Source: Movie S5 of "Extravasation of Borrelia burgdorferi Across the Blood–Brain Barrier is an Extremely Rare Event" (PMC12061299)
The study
The authors perfuse fluorescent Borrelia burgdorferi (Bb), the Lyme disease bacterium, through 3D microvessels and film how the bacteria interact with the vessel wall under flow. Vessels are lined with human stem cell-derived endothelial cells, either non-tissue-specific (iEC) or brain-specific (iBMEC), in a 150 µm diameter channel in type I collagen, which serves as the extracellular matrix (ECM).

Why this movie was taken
It illustrates how the authors count bacteria at the equatorial plane of an iEC microvessel over 1 min. iECs are stained with CellTracker deep red (magenta); Bb express GFP (green). Labels mark the lumen and the ECM; flow is left to right. Single panel, 61 frames, printed clock 00:00 to 01:00 (about 1 s per frame). Scale bar 100 µm. Standard perfusion in the study is 5 x 10^6 Bb per mL at 1 dyne cm^-2; the legend does not restate this, or any treatment, for this movie.

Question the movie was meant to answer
Where are bacteria relative to the vessel wall during one minute, do any come into focus in the ECM, and if so how many?

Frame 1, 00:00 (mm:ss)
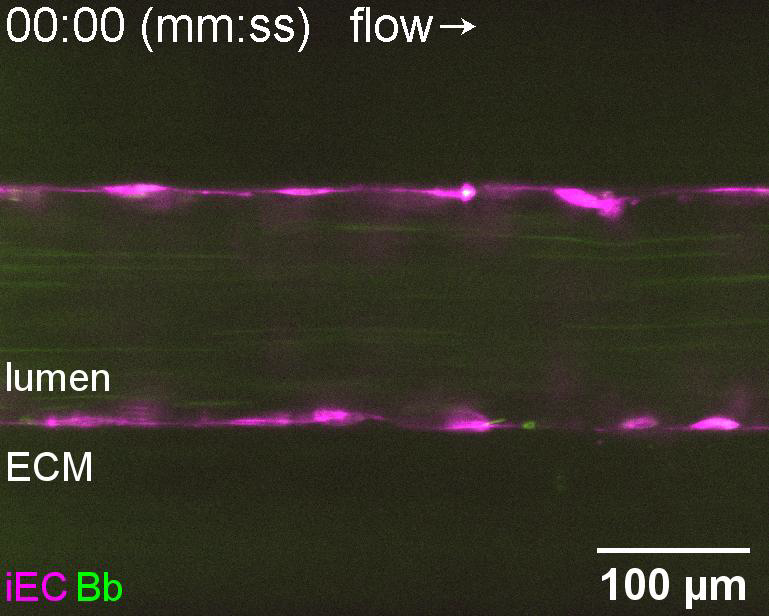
The human endothelial cells (iECs) line a channel in type I collagen, forming a one-cell-thick barrier between perfused lumen and matrix. The equatorial plane cuts this tube lengthwise, so each wall appears edge-on: CellTracker fills thin, flattened cell margins and thicker bulges, probably around nuclei. Borrelia is a spirochete, known from other work to be about 10-20 µm long and to swim using flagella inside its periplasm. To leave a vessel it must resist the flow, hold onto endothelium, cross it and move through collagen. The minute of filming tests how far along that route bacteria are found.

At the start, most visible bacteria are being carried by flow: their GFP is drawn into faint streaks parallel to the vessel, many much longer than a cell body, because they move during the exposure. At the lower wall, a short, sharp rod beside an iEC and a compact spot just downstream are not smeared, so these bacteria are probably held or moving slowly. One frame cannot show whether they sit on, within or beneath the endothelium. A dim, blurred signal lies roughly 35-40 µm into the lower ECM, possibly a bacterium outside the focal plane; it is not yet a clear in-focus count.

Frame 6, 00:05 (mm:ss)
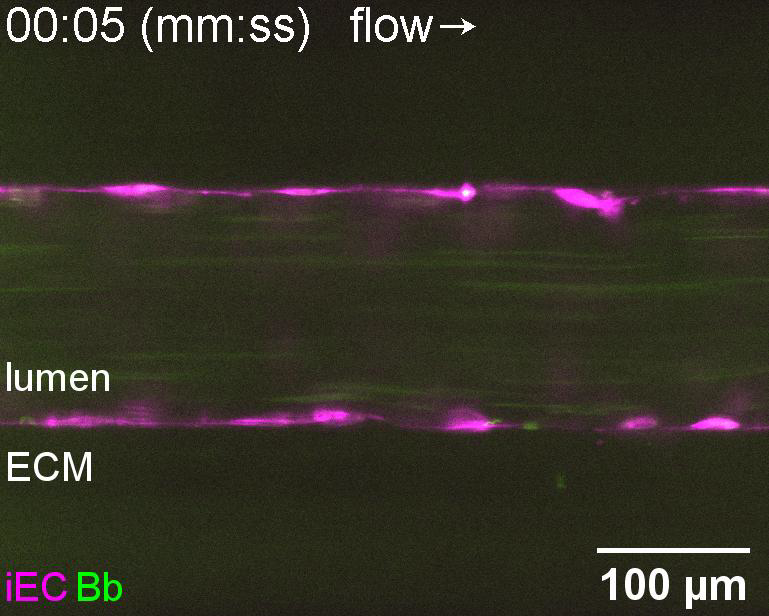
Three bacteria at the lower wall resist the flow for all five seconds, while luminal bacteria stream past. The flow they resist is gentle here. Following streaks from one frame to the next gives a smooth, parabolic profile: about 250 µm/s on the axis, 60 µm/s at 10 µm from the wall and 20 µm/s at 3 µm. If the medium is about as viscous as water, that is a wall shear stress near 0.07 dyne cm^-2, well below the study's standard 1. An unattached cell a few micrometres from the wall should still have moved about 100 µm in this time, so these three are probably tethered, or sheltered within or beneath the endothelium. They are not rigidly fixed: the rod beside the iEC keeps its place but goes from straight to bent, and one near the upstream end of the wall changes between a small arch and a compact form. Periplasmic flagella probably drive this bending, though flow tugging on a partly held cell could contribute.

The signal in the lower ECM stays about 35 µm from the endothelium and becomes sharper, which strengthens the case for a bacterium in the collagen, now coming into focus. It does not visibly advance, and its crossing was not filmed. The iECs do not change visibly.

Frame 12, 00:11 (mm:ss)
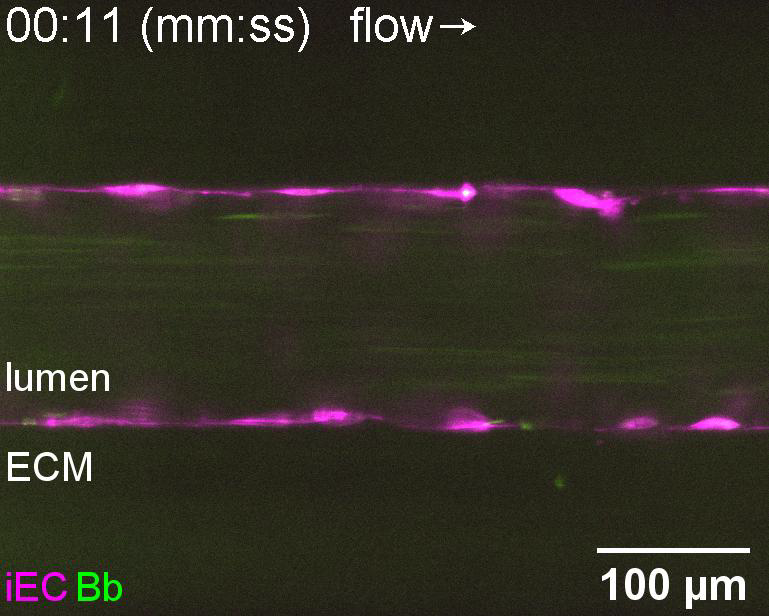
The wall-associated Borrelia keep their positions for another six seconds while changing shape, which favours flexible, living cells held at a few points over inert debris stuck to the endothelium. The rod beside the iEC goes from bent to compact to nearly straight, tilting on the way, with one end staying near the cell. Its downstream neighbour shifts from a compact, bright spot to a longer, dimmer form and back, without net travel. Flagellar bending or rotation in and out of the focal plane could produce this; neither cell visibly crosses the endothelium.

In the lower collagen, the bacterium about 35 µm from the wall remains in focus as a small, compact signal and makes no clear progress. A second candidate, a faint curved signal, appears in the upper ECM in the last two seconds, roughly 65 µm beyond the endothelium. Having appeared this far from the wall, it probably entered the focal plane from neighbouring collagen instead of leaving the lumen just now. It is still too dim to count confidently.

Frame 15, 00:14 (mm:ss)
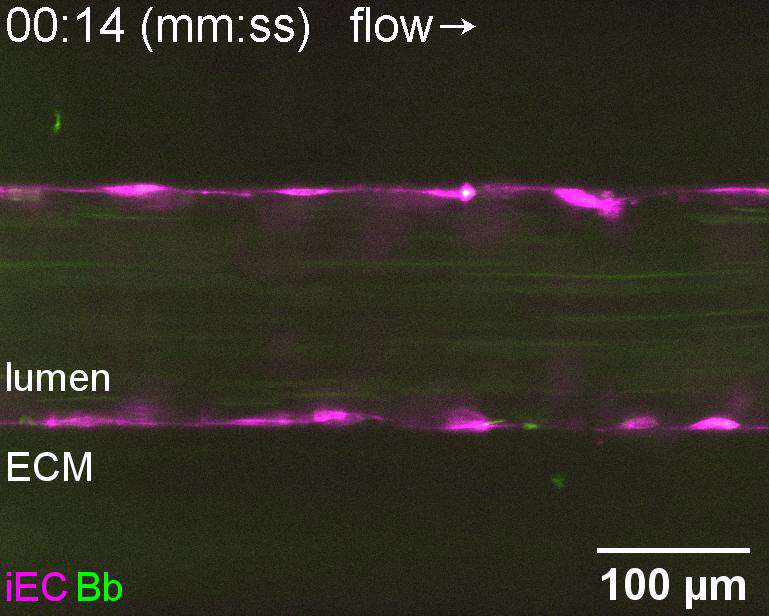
The bacterium in the upper collagen is actively swimming: over three seconds, the faint curved signal sharpens into a rod about 13 µm long, the right size for a single Borrelia, and advances roughly 20 µm toward the vessel. This makes it a confident in-focus ECM count. Its speed, about 6-7 µm/s, is plausible for flagellar motility, although some of the apparent shift may come from more of its body entering the focal plane. It travels nearly perpendicular to the endothelium and toward the lumen, so outward seepage from the vessel is an unlikely cause. Being in the matrix therefore does not mean steadily moving away from the vessel; this cell may be exploring the collagen, and it is still about 45 µm from the wall.

The lower-ECM bacterium changes outline but stays in place, perhaps reorienting or held by collagen fibres. The wall-associated cells keep flexing without net travel, while luminal bacteria still stream past.

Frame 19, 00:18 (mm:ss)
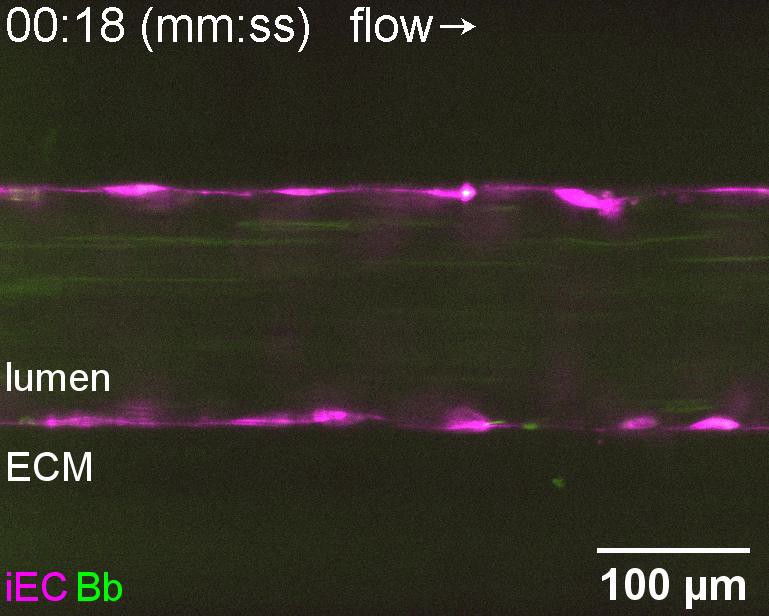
The upper-collagen Borrelia turns out of the equatorial plane without reaching the vessel. For about three seconds its in-focus part edges closer to the endothelium at only about 1 µm/s while shortening. The end nearer the vessel dims first, as if the cell is tilting and leading with that end into collagen above or below the plane. By 00:18 only a faint, elongated haze remains, centred about 33 µm from the wall and some 8 µm closer than a second earlier. It has probably swum out of focus while still heading for the vessel, since photobleaching or death would be unlikely to dim one end first and then shift the blurred signal forward. The slow seconds may partly reflect this tilt, because motion out of the plane is not seen.

This bacterium still counts as one that came into focus in the ECM. Together with the lower-collagen cell, which changes outline but stays put, that makes two so far. The wall-associated bacteria keep their positions against the flow, and no crossing is visible.

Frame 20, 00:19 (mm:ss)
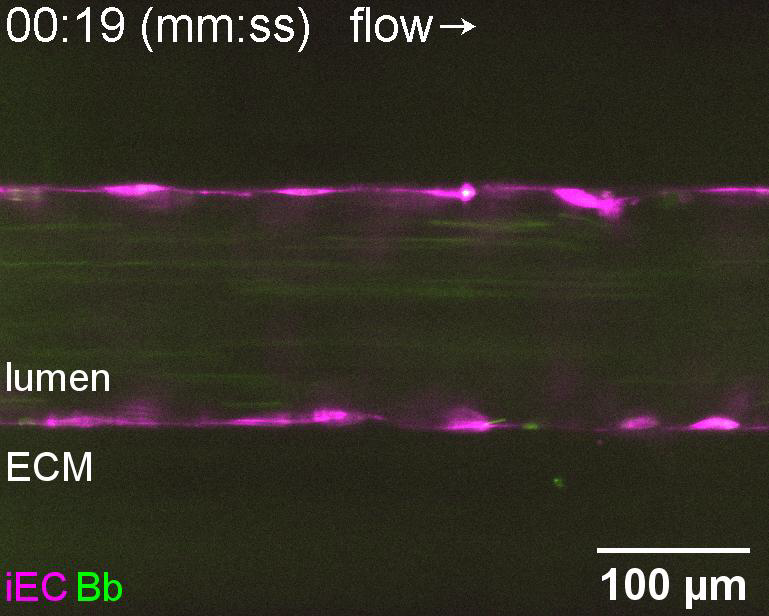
The upper-collagen Borrelia keeps heading for the vessel while out of focus. Its faint haze is now centred only about 17 µm outside the endothelium, roughly 16 µm closer than a second earlier and in line with its last path. This fits a cell swimming vesselward just above or below the plane. It is too dim to show a body or any contact with the wall, and the in-focus ECM count stays at two. The lower-collagen cell remains about 35 µm from the wall as a compact signal, changing outline without advancing.

At the lower wall, the rod beside the iEC tilts again, its downstream end lifting about 2 µm toward the lumen while its upstream end stays by the cell. That end therefore probably projects on the luminal side, with the bacterium tethered upstream; flagellar motion or fluctuating pull from the flow could pivot it. The cell just downstream holds its place. A blurred bacterium along a dim stretch of the upper endothelium has moved about 20 µm downstream since 00:18, so it is drifting in the slow near-wall layer and is not attached. Elsewhere in the lumen, flow has replaced the streaks.

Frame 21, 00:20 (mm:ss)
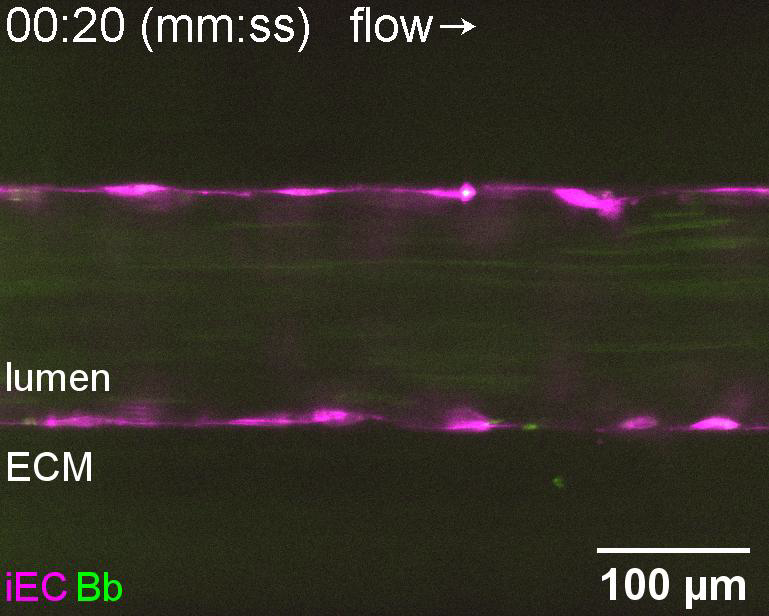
The upper wall's blurred bacterium does not stay: it shifts about 15 µm farther downstream in this second, still near the endothelium and out of focus, so it is drifting with the slow near-wall flow and should not be counted as adherent.

Just upstream, an iEC bulges roughly 15-20 µm into the lumen and appears to shape the flow. Borrelia streaks beside it bent slightly away from the wall at 00:19, and those downstream now slant back toward it, as expected if slow, viscous flow narrows around the cell and spreads out again behind it. Such a bulge could bring bacteria closer to the endothelium, but these are still being swept along and none is seen to attach.

At the lower wall, the rod beside the iEC dims and looks shorter, so it has probably pivoted or bent partly out of focus while still tethered. Its neighbour and the lower-collagen bacterium stay put. In the upper collagen, a faint haze persists about 17-19 µm outside the endothelium, probably the same out-of-plane swimmer. The in-focus ECM count remains two.

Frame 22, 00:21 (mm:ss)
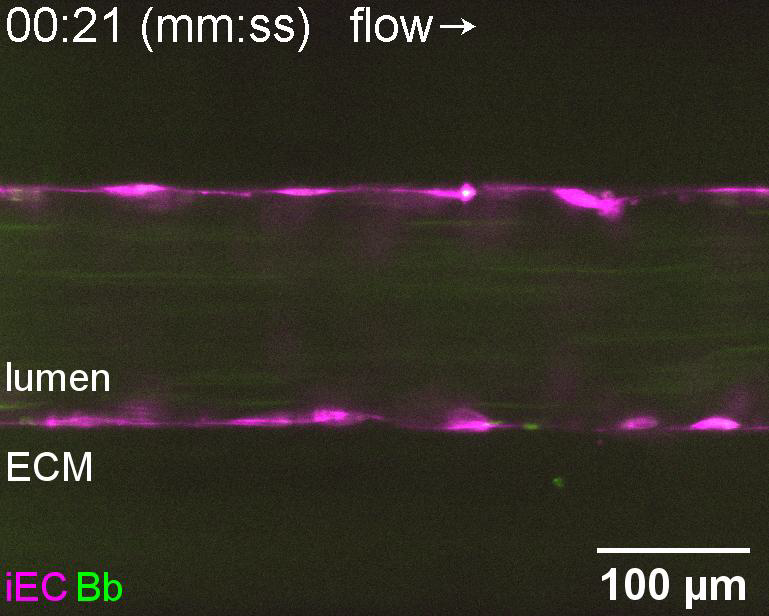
The lumen's flow profile shows in how far Borrelia are carried during one exposure. About 50 µm from the upper endothelium, a streak stretches roughly 130 µm, while a bacterium passing about 10-12 µm above the lower wall, over the iEC beside the tethered rod, leaves one only about 30 µm long. Flow that slows toward the wall, as expected for laminar flow in a tube, would produce this, although focus and brightness also affect visible streak length. Even in the slower layer this bacterium is swept along, so nearness alone did not capture it.

The tethered rod stays dim beside its iEC, and its downstream neighbour keeps its position with only a slight change in outline. The lower-collagen bacterium also stays put, so the in-focus ECM count remains two. The slanted streaks downstream of the bulging iEC have been swept away without comparable ones replacing them, so this second does not further test whether the cell deflects flow.

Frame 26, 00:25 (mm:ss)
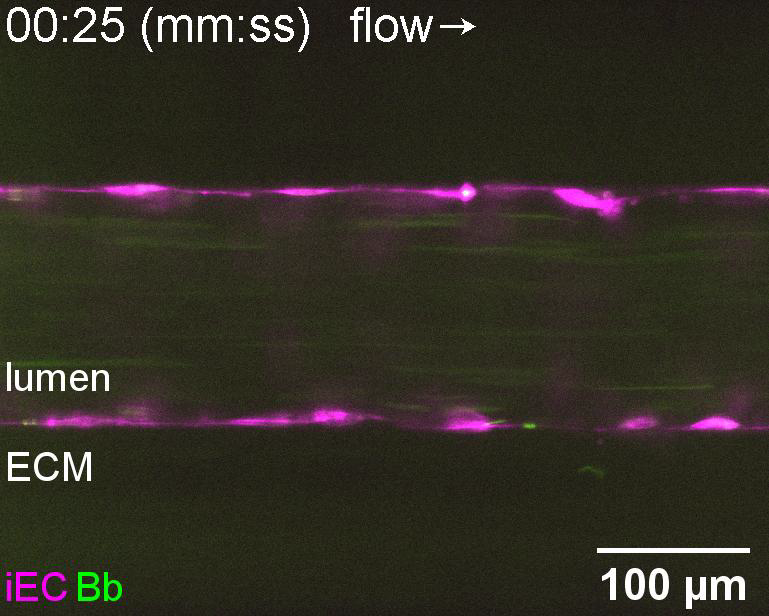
The lower-collagen Borrelia has switched from staying put to travelling. It begins to extend from its compact form at 00:23, then moves off as a slender, bent cell about 17 µm long. By 00:25 it lies roughly 23 µm farther downstream and about 28 µm from the endothelium instead of 35 µm. Most of the shift occurs between 00:23 and 00:24, partly because the body unfolds. After many seconds in place, this abrupt start favours flagellar swimming, perhaps after reorienting or freeing itself from fibres, over steady interstitial drift. It is probably the same cell, so the in-focus ECM count remains two.

In the lumen, a short, curved bacterium passes close above the upstream lower iEC, advancing about 30 µm per second from 00:23 to 00:25 and ending faint. The flow itself moves at about that speed 4-5 µm from a surface, and this cell is roughly that far above the iEC, so it is probably being carried in the slow near-wall layer; adhesion is not needed to explain its pace. The tethered bacteria hold their places.

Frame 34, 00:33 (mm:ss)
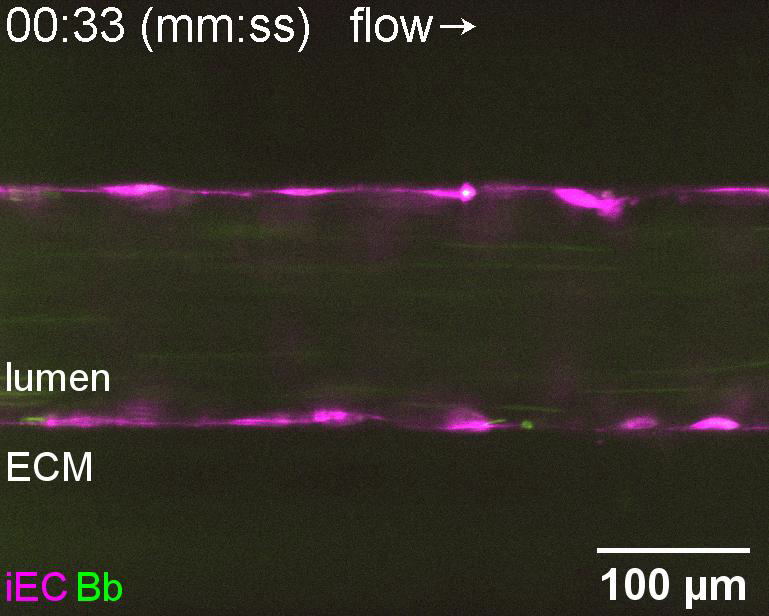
A Borrelia comes to rest against the upper endothelium in view of the camera. At 00:32 a dim rod about 12 µm long appears on the luminal face of the thin stretch beside the upstream upper iEC, and at 00:33 it is still there, where free cells would have moved on by about 20 µm. A faint signal just upstream at 00:31 suggests that flow brought it in, although the upper-collagen swimmer was last detectable outside the same stretch, so arrival from the matrix side cannot be ruled out.

The lower-collagen Borrelia leaves the equatorial plane almost as soon as it starts to travel. At 00:26 it is a faint haze about 7 µm farther downstream and 30 µm from the endothelium; by 00:27 it is gone. It probably swam above or below the plane. No bacterium is now in focus in the ECM, but the cumulative count stays at two.

At the upstream end of the lower wall, the tethered cell flickers between an arch and small spots. From 00:31 a second, bright bacterium enters along the wall beside it and slides over it by 00:33, moving downstream at about 10 µm/s or slightly more. The other two tethered cells hold their places, and no crossing is visible. Streaks curve below and beyond the bulging iEC again at 00:26 and 00:29, strengthening the case that it deflects flow.

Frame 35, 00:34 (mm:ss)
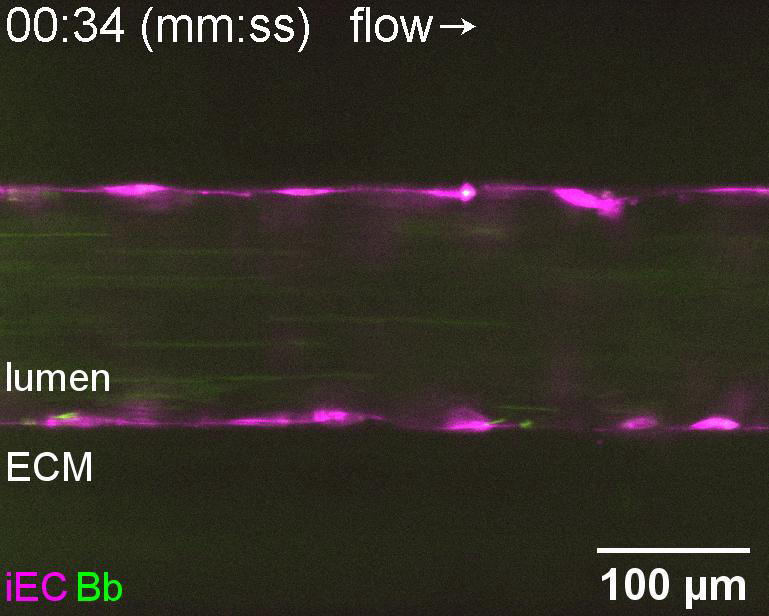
A Borrelia moves slowly along the lower endothelium while luminal bacteria farther from the wall pass as long streaks. The bright rod at the upstream end shifts about 20 µm downstream in one second and now lies along the luminal face of the next iEC, with its downstream end slightly raised. The tethered cell it passed is visible separately at wall level.

The mobile cell's speed is what the flow alone would give 3-4 µm from a surface, so it may simply be carried in the slowest layer. Dragging on short-lived bonds remains possible, since spirochetes dragging in mouse venules cover 100 µm in 3-20 s (PMC2542414), but speed does not separate the two here. Swimming alone is a less likely cause, since the ECM swimmer managed only several micrometres per second. One step cannot show whether it will stop on this iEC.

The bacterium that came to rest on the upper endothelium keeps its place, as do the other two tethered cells at the lower wall. The ECM count remains two.

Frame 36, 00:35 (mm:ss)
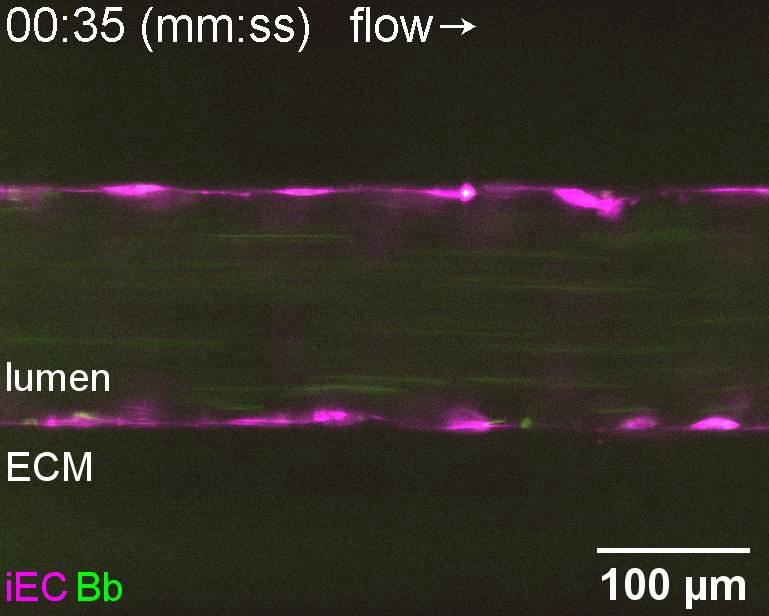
The mobile Borrelia stays close to the luminal face of the upstream lower iEC but slows: it advances about 11-12 µm this second, roughly half its previous step. It also tips over. Its downstream end, raised at 00:34, now slopes down toward the endothelium just past the thickest part of the iEC, and its GFP is dimmer, perhaps because part of the body has turned out of focus. A brief touch against the cell could slow it and turn it, but so could dipping into even slower fluid next to the surface. Two steps cannot show whether it will stop.

The tethered bacterium behind it is visible separately and has returned to its small arch. The downstream tethered pair hold their places. Beside the neighbour, a faint, blurred plume of GFP now rises about 10 µm into the lumen. It could be another bacterium held just out of focus, or part of the neighbour reaching out of the plane. The upper-wall bacterium also holds. No bacterium is in focus in the ECM, so the count remains two.

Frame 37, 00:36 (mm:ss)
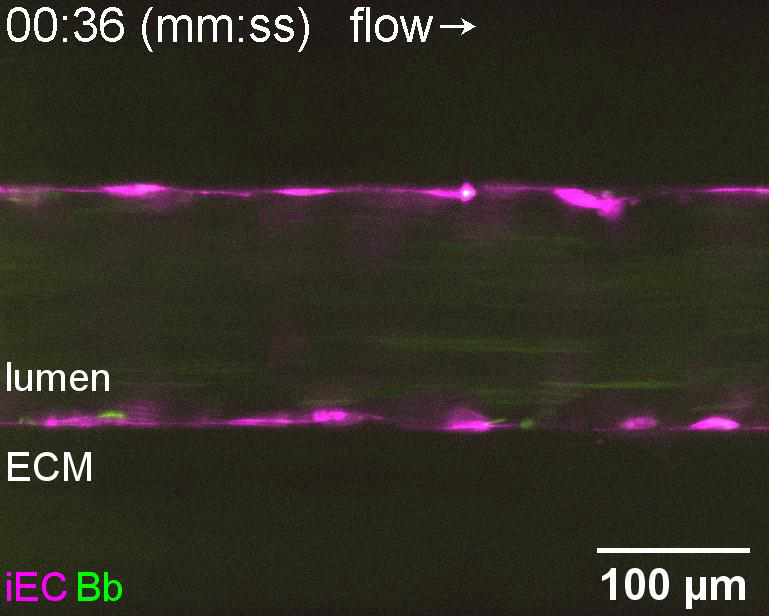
The mobile Borrelia does not stop on the upstream lower iEC: it moves about 19 µm farther downstream this second, after about 12 µm in the one before. The slowing at 00:35 was a brief hesitation and not the start of arrest. Its GFP is brighter and its body, about 15-17 µm long, now forms a shallow arch just on the luminal side of the cell, with more of it apparently back in focus. It is far slower than a bacterium about 28 µm above the lower wall, whose streak spans roughly 80 µm within one exposure, but that is the difference laminar flow alone would make between those depths. Its regained speed matches fluid only about 3 µm from a surface, so any contact at 00:35 did not hold it.

The tethered cell behind it dims but stays put. The downstream rod tilts slightly more toward the lumen beside its iEC, and its neighbour flattens without travelling. The ECM count remains two.

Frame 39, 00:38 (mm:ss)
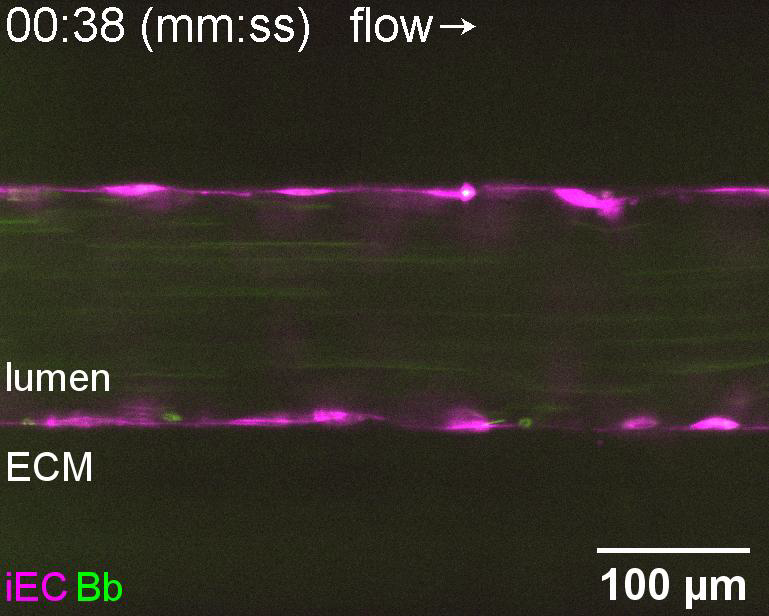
The mobile Borrelia keeps moving along the lower endothelium and has now passed the thick part of the upstream iEC, onto the thin stretch before the next cell. It covers about 40 µm in two seconds in two similar steps (roughly 18 and 21 µm), so its pace is steadier than before and it still shows no sign of arresting. Its body dims and dips at its downstream end at 00:37, then by 00:38 looks thicker and shorter, a few micrometres above the wall. It has probably bent or tilted partly out of the plane. Tumbling in near-wall shear would turn it this way, and pivoting about a brief contact could too.

The neighbour downstream of the tethered rod stays in place but now forms a small ring, 7-8 µm across. A cell curled into a loop would fit, since that circumference roughly matches one Borrelia's length. The other tethered cells hold, and the ECM count remains two.

